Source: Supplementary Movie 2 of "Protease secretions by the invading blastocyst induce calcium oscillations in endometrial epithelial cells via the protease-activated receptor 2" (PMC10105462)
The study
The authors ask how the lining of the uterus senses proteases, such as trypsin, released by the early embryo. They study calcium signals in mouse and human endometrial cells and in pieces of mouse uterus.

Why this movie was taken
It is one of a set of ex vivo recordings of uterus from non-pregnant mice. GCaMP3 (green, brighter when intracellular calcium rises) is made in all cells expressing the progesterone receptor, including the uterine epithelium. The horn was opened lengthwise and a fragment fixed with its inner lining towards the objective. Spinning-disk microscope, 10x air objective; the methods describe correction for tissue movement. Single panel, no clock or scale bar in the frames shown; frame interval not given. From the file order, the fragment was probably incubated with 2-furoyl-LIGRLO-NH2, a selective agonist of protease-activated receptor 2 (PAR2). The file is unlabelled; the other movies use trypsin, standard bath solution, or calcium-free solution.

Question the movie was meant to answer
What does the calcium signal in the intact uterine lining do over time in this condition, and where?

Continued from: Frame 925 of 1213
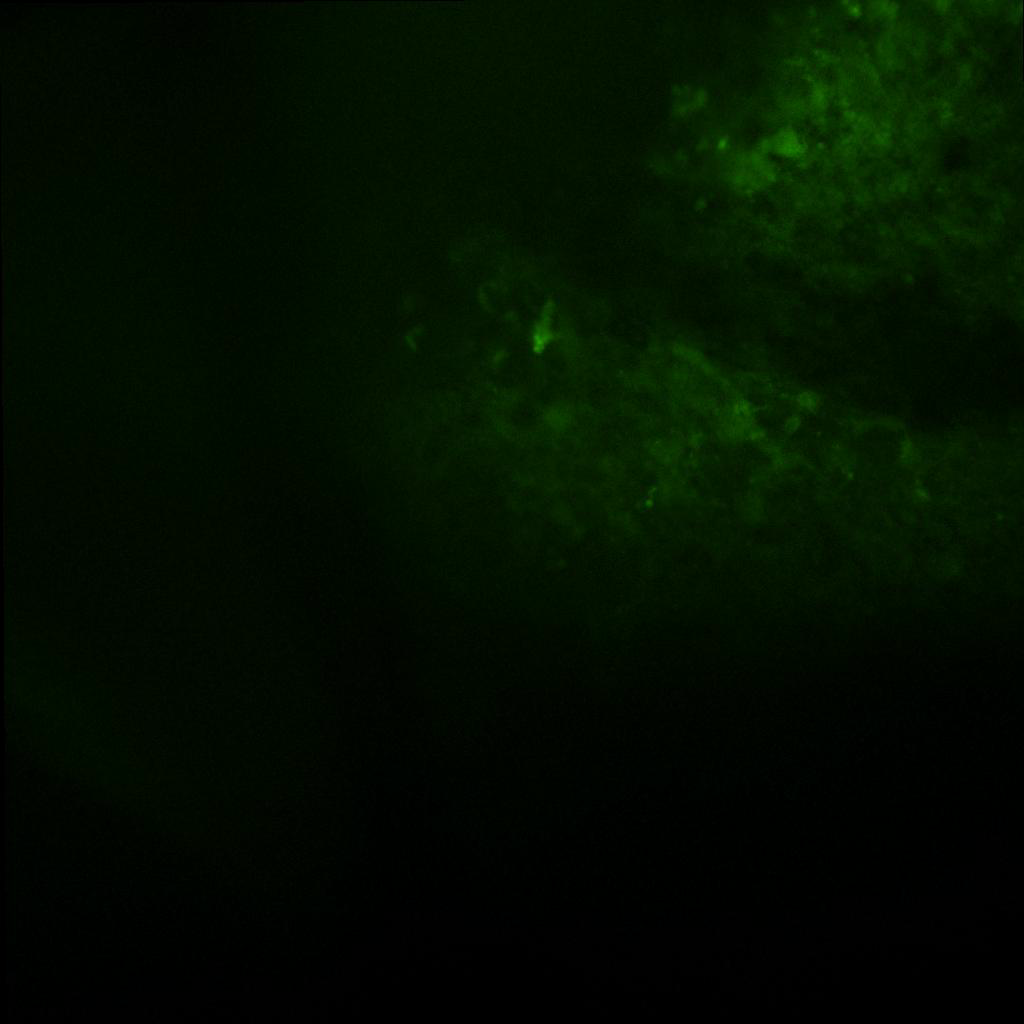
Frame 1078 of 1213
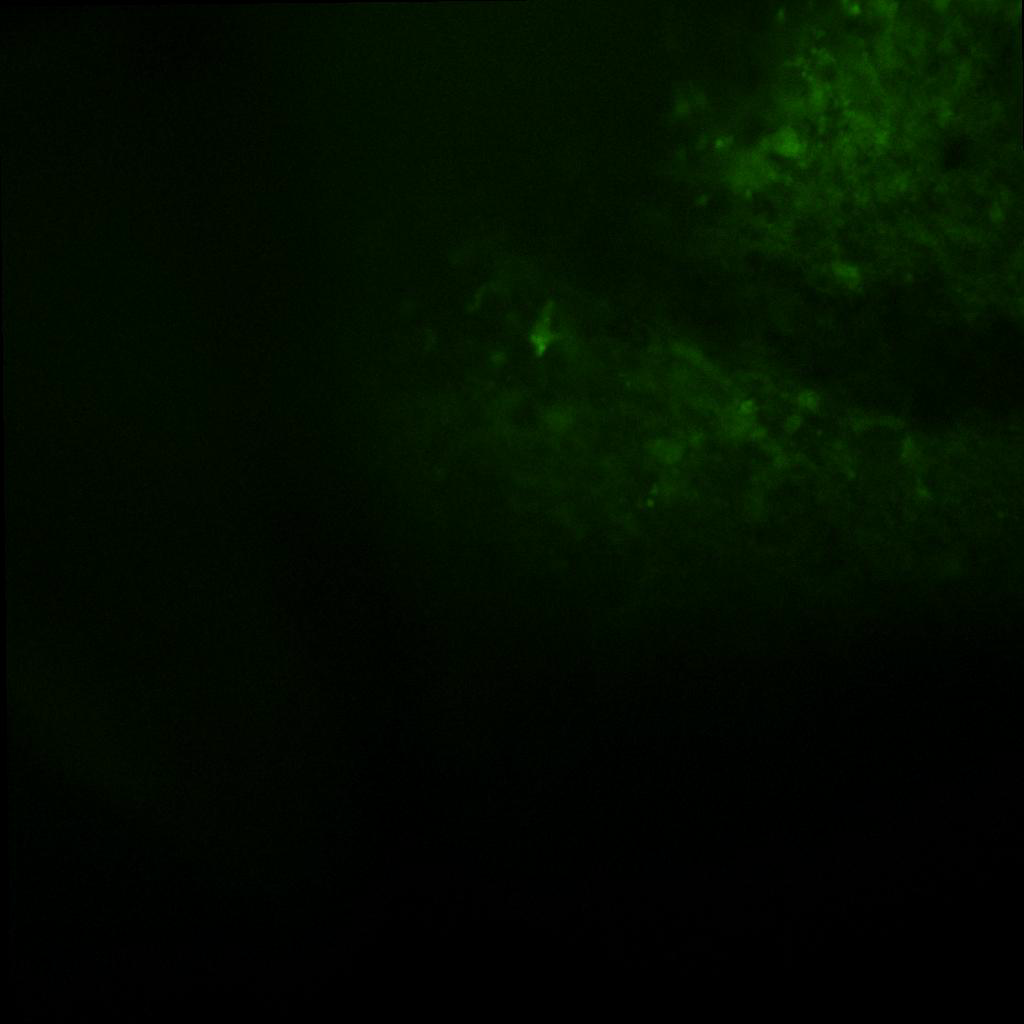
Small groups of attached epithelial cells continue to fire separate calcium rises on both folds. A patch beside the pit in the neighbouring fold brightens strongly near frame 941. Around the middle of the interval, two neighbouring patches on the central fold brighten together: the one beside the fold edge soon falls back, while the other fades only partly. Near 1036 the interior group of the neighbouring fold fires again, its fourth rise, and this time an adjacent patch starts within a frame or two and recovers more slowly. At the end a small group at that fold's margin, facing the gap, becomes clearly brighter.

Store release followed by pumping fits the brief rises, and the partial recovery on the central fold could reflect continued calcium entry. The two near-simultaneous pairs may share a signal, perhaps through released ATP or gap junctions, but the interior group fired last time without its neighbour, so any coupling is not obligatory. No front crosses either fold. PAR2 could drive this, although spontaneous activity would look similar.

At the fold tip, the V-shaped fragment fades away and the long-lasting bright cluster draws into a compact wedge, still suggesting loose or damaged cells.

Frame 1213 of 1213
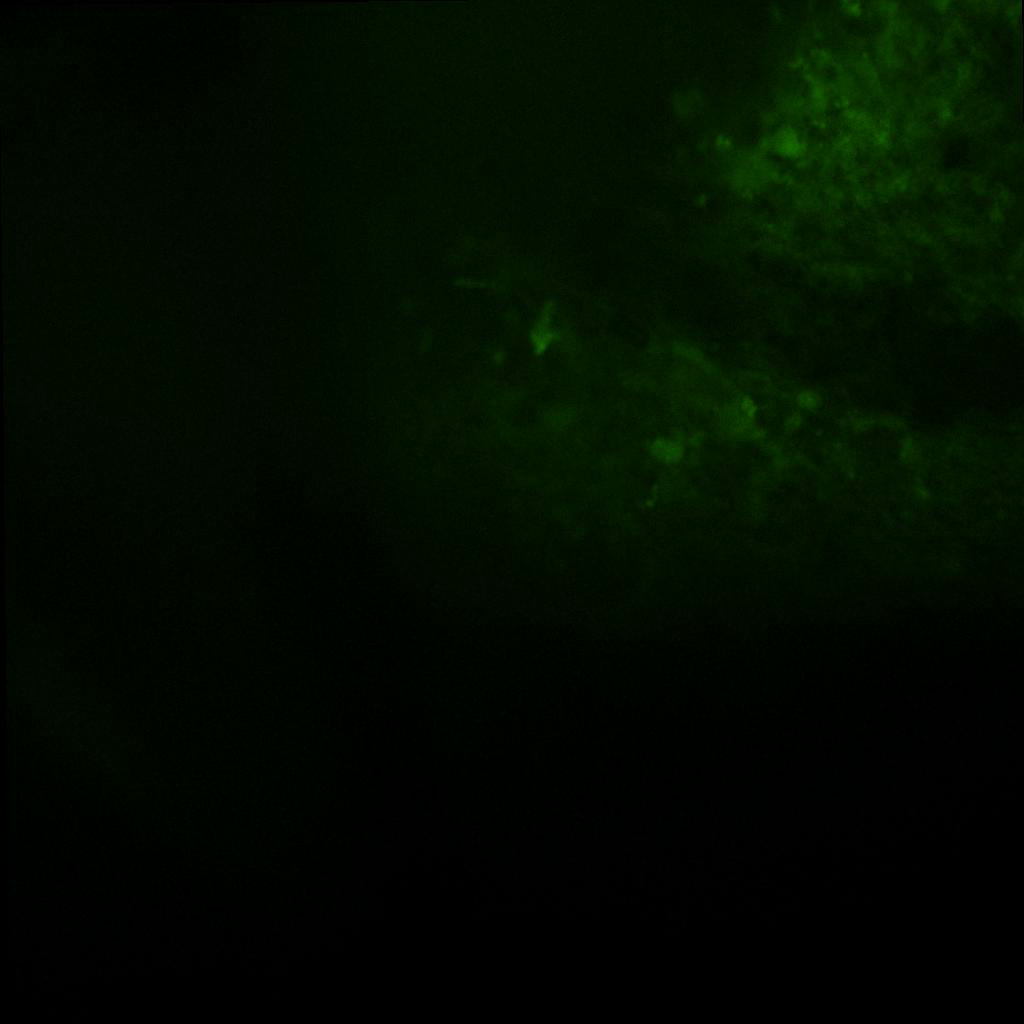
The neighbouring fold now shows its most concerted activity. After the group at its margin recovers by about frame 1090, at least five separate sites across that fold brighten within about 15 frames, between 1102 and 1116: a patch at the edge, the recurring group at the fold tip, a small compact spot, an interior patch, and the strip beside the pit, which again spreads from the end away from the pit. Earlier, sites fired one or two at a time. Random overlap of independent groups rarely produces such a cluster but could, so a shared signal such as released ATP is only a guess. No front links the sites, and cells between them stay dim. Two patches fire again near 1183.

On the central fold, the interior patch that had recovered only partly brightens slowly from about 1100 and stays above its surroundings to the end. Renewed store release with continued calcium entry could explain this longer plateau, but slow clearance would look similar. If PAR2 agonist is present, repeated local firing is compatible with it, but without a control or a marked addition time, spontaneous activity remains possible.

At the fold tip, the wedge keeps its shape, while a faint curved strand beyond it straightens, again suggesting loose cells or mucus.

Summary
The uterine lining is a folded epithelial sheet. If PAR2 is engaged, its cells should release stored calcium through Gq and IP3, prolong the rise by calcium entry, and perhaps pass it to neighbours. Times are frame numbers, because the interval is unknown.

Small groups of attached cells fire brief calcium rises throughout the recording, from about frame 10 onward, mostly in the neighbouring fold, while most of the sheet stays near rest. Several groups repeat. One at that fold's tip fires six times, starting near 171, 330, 506, 698, 921 and 1112; a strip beside a dark pit fires five times, at 18 to 24, 230, 520, 794 and 1115; an interior group fires four times. Most rises last 15 to 30 frames and add a quarter to two thirds to the local signal. The central fold fires less often, near 334, 433, 796 and 997, and one interior patch rises slowly and is still bright at 1213. Near 1102 to 1116 at least five sites in the neighbouring fold fire almost together.

At the central fold tip, single cells or fragments brighten, change shape and fade, and are probably loose or damaged. GCaMP3 dims overall, probably mainly through bleaching.

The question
The movie answers this partly. Calcium rises locally and repeatedly, in small groups of attached cells on both folds, from the beginning to the end. Rises are mostly brief and groups keep separate timing, apart from a few near-simultaneous pairs and the late cluster. Spread is seen only over short distances, along the strip; no wave crosses a fold.

Whether PAR2 causes this cannot be decided: agonist identity and addition time are unmarked. Two companion recordings, also unlabelled, contain similar isolated rises, so the pattern is not unique to this one; in a third the same measurement found none between about frames 30 and 1060, but the tissue dims strongly. In cultured human uterine epithelial cells trypsin causes oscillations that need store-operated entry, yet irregular spontaneous activity also occurs (PMC8381647).

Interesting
1. The strip beside the pit rises from the same end in all five firings, reaching the other end four to six frames later, and its starting end sometimes fires alone. This suggests a pacemaker-like end with coupling that can fail. Confidence in the direction is high, in the mechanism low. Gap-junction blockers, apyrase and a gland marker such as FOXA2 would test it.

2. The group at the neighbouring fold's tip fires every 160 to 220 frames, while other groups are less regular, and several sites fire together near 1110. Confidence in the repeats is high; the cluster could be chance. Vehicle and PAR2-blocked tissue, calcium-free solution and an ORAI inhibitor would show whether the rhythm needs the receptor and calcium entry.

3. Cells or fragments at the central fold tip repeatedly round, lengthen and fade. They could be shedding epithelial cells, motile cells or drifting mucus. I am confident about the shape changes, but not the identity. Membrane, mucin, epithelial and leukocyte labels, with a death dye, would identify them; comparing gently and roughly opened horns would test dissection damage.

